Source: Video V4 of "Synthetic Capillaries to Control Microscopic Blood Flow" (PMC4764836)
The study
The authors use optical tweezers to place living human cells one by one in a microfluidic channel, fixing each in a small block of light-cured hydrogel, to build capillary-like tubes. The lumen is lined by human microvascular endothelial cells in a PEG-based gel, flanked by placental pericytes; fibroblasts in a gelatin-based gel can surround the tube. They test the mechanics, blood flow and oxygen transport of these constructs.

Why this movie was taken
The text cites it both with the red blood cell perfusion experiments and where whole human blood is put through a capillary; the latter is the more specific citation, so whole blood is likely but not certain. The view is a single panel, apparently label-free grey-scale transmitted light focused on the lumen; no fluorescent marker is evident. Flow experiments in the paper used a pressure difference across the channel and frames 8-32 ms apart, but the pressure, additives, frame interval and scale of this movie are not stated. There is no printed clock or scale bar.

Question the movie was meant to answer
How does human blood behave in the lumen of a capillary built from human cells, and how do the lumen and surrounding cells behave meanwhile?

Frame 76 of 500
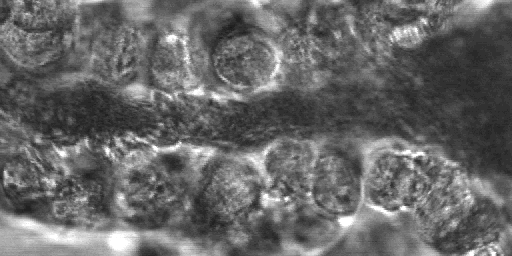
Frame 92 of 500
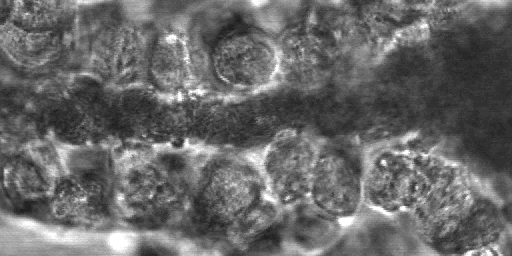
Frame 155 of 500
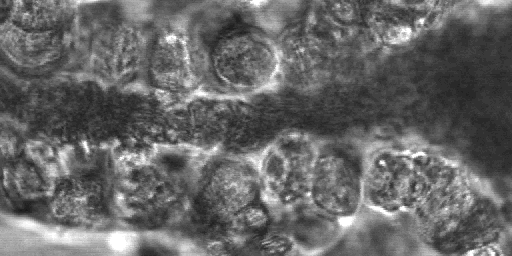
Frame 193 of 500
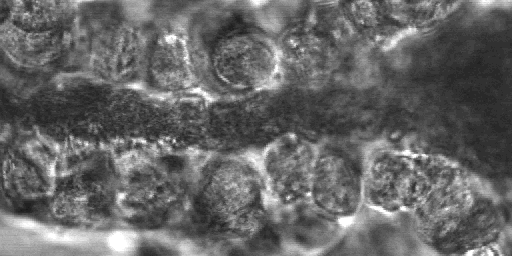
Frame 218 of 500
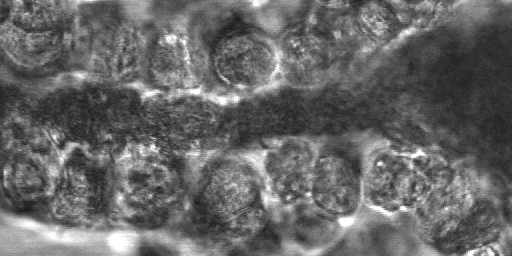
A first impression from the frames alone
Separate sites repeat on one shared cycle of about 167 frames, as expected if a pulse lasting close to two frames is sampled stroboscopically. The frames give several independent clocks with nearly the same interval. Full standstills fall near frames 127-142, 293-306 and 464-474. Weaker lulls with alternating shifts fall near 57-65, 218-230 and 388-401. The farthest pocket is empty by about 84, 251 and 420. Clean-edge phases at the upper mouth cluster near 24-58, 186-229 and 357-385. The frame parity of the side-route shuttle also seems to slip once per cycle. Even frames show the cleft occupied at 70-84, but frame 87 shows it on an odd frame, as does 243. The body stays in the cleft at 251-257, after which the returns are mostly on even frames (264, 268, 270, 276) and stay even at 405-420. It stays in the cleft again at 421-427, and the returns at 439 and 443 are then odd. A real slow pressure cycle would explain the lulls but not a parity slip. The slip suggests a fast drive slightly off half the frame rate, so the standstills may be sampling phases and not real stops. Some frames do not fit (229, 267, 480), so this is a pattern to test and not proof.

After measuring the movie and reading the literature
Blood in the capillary repeats every 167 frames
In one movie of whole blood in a lab-built capillary, about three repeats of a 167-frame to-and-fro cycle are seen, with an odd/even flicker that swaps frames from each cycle to the next; a timing test argues that the slow stops are real and not a filming illusion, while the source of the flicker is untested.

The movie shows whole blood in a capillary built from human cells. The first reader proposed that several sites share a cycle of about 167 frames, that odd and even frames swap roles once per cycle, and that a pulse lasting almost two frames explains both, the stops being sampling phases.

Two tests bear on that explanation. Refilming, or a pressure log, is not available. The test that could be run went against it. The image is scanned line by line, so lower rows are recorded later. A drive near half the frame rate should move the lulls by about 5.6 frames from upper to lower rows, assuming 0.3 s per file frame. They moved by -1.0 +/- 0.5 over six lulls, and +0.8 +/- 0.9 in a repeat without the lowest rows; artificial delays of that size were recovered.

The pattern itself is real, in this one movie over about three cycles. Three of three standstills (near 132, 300, 465) and three of three weaker lulls (near 59, 225, 393) were found. Stillness repeats at lag 167 with r=0.89. Frames after a lull resemble those before it, though direct tracking shows reversal in only 13 of 18 tests. The odd/even flicker repeats with positive sign at lag 167 and negative at 166 and 168 in 10 of 10 site-by-cycle comparisons; these sites share one flow and are not independent. Because 167 is odd, parity must swap each cycle. The best single frequency of 4,990 was 0.497 cycles per frame in 5 of 7 signals, only slightly better than the slow rhythm; scrambling parity removed that gain in 4 of 4.

So the observation stands, and the explanation only in part. The most likely reading is a real slow cycle with genuine stops, carrying a faster pulsation. It leaves unexplained why the flicker is locked to the cycle, which a sampled periodic drive would explain. The cause was not seen. Equipment is the likeliest source by inference. The Supplement gives 16 ms frames and 150 s, but 500 such frames last 8 s, so the file is probably thinned and aliasing of the fast part remains open.

V1 and V2 show no such cycle (0 of 2), and the measurement does find it in the main movie at their half rate. The paper does not mention it in the passages read, nor in Figures 4 and 5. Aliasing and pump pulsation are known. The practical point is modest: flow speed and stopping in this file should not be read as physiology.

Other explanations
1. Reader's version: one steady drive near half the frame rate, stops being sampling phases: about 25%, lowered from my first draft. For: best of 4,990 frequencies in 5 of 7 signals; parity swap 10 of 10; file probably thinned. Against: row timing with positive control; also a simple sinusoid at half rate would be moving fastest where odd and even frames agree, not standing still (inference). The row test would lose force if file frames were several times further apart than 0.3 s, or if frames were averaged or compiled in an unknown way.
2. Other, about 19% in all: swept drive, regular frame thinning with uneven steps, local frame-order errors, self-sustained oscillation of the blood. A chirp scan scored weakly. Random frame dropping is unlikely because the jitter repeats in 10 of 10 comparisons.
3. Noise or pattern-finding: about 1%.
4. Stage drift or focus: unlikely; brightness is stable and wall cells look fixed in the sheets.

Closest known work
Nearest opened: PMC7720908 (passages read): strobed microscopy of a periodic motion (zebrafish heart) is subject to temporal aliasing, so apparent motion can mislead. Same hazard; here it is only one candidate.
PMC7231304 (passages read): stepper-motor pulsation in syringe-pump microfluidics. Same class of equipment cause; the source paper used a pressure controller for flow.
PMC9270315 (passages read): modelled self-sustained blood-flow oscillations in a three-node network. An oscillation too, but it depends on redundant branches.
Search abstracts only: PMC4263077 (optical gating), PMC12179702 (reciprocating red-cell flow on chip).
What is left as new: only the description of this one file (167-frame cycle with odd/even swap).

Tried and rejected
Period-three stretch at 84-99, first seen by eye: withdrawn as a general argument; measured only in the cleft, clear in 1 of 3 cycles and weak in another, and absent at the mouth.
Sliding site spectra: confounded by moving texture.
Chirp phase scan: weak. The cosine same-phase score for constant f in that call is uninformative by construction.
Frame seriation: 2 of 4 half-cycles orderly.
Row-band time displacement: wall and lumen agree (0.4-0.7), bottom band does not.
PIV: valid in under half of frames.
In-frame shear as a velocity meter: dominated by texture; it shows no 167-frame period (r -0.06 to 0.10).

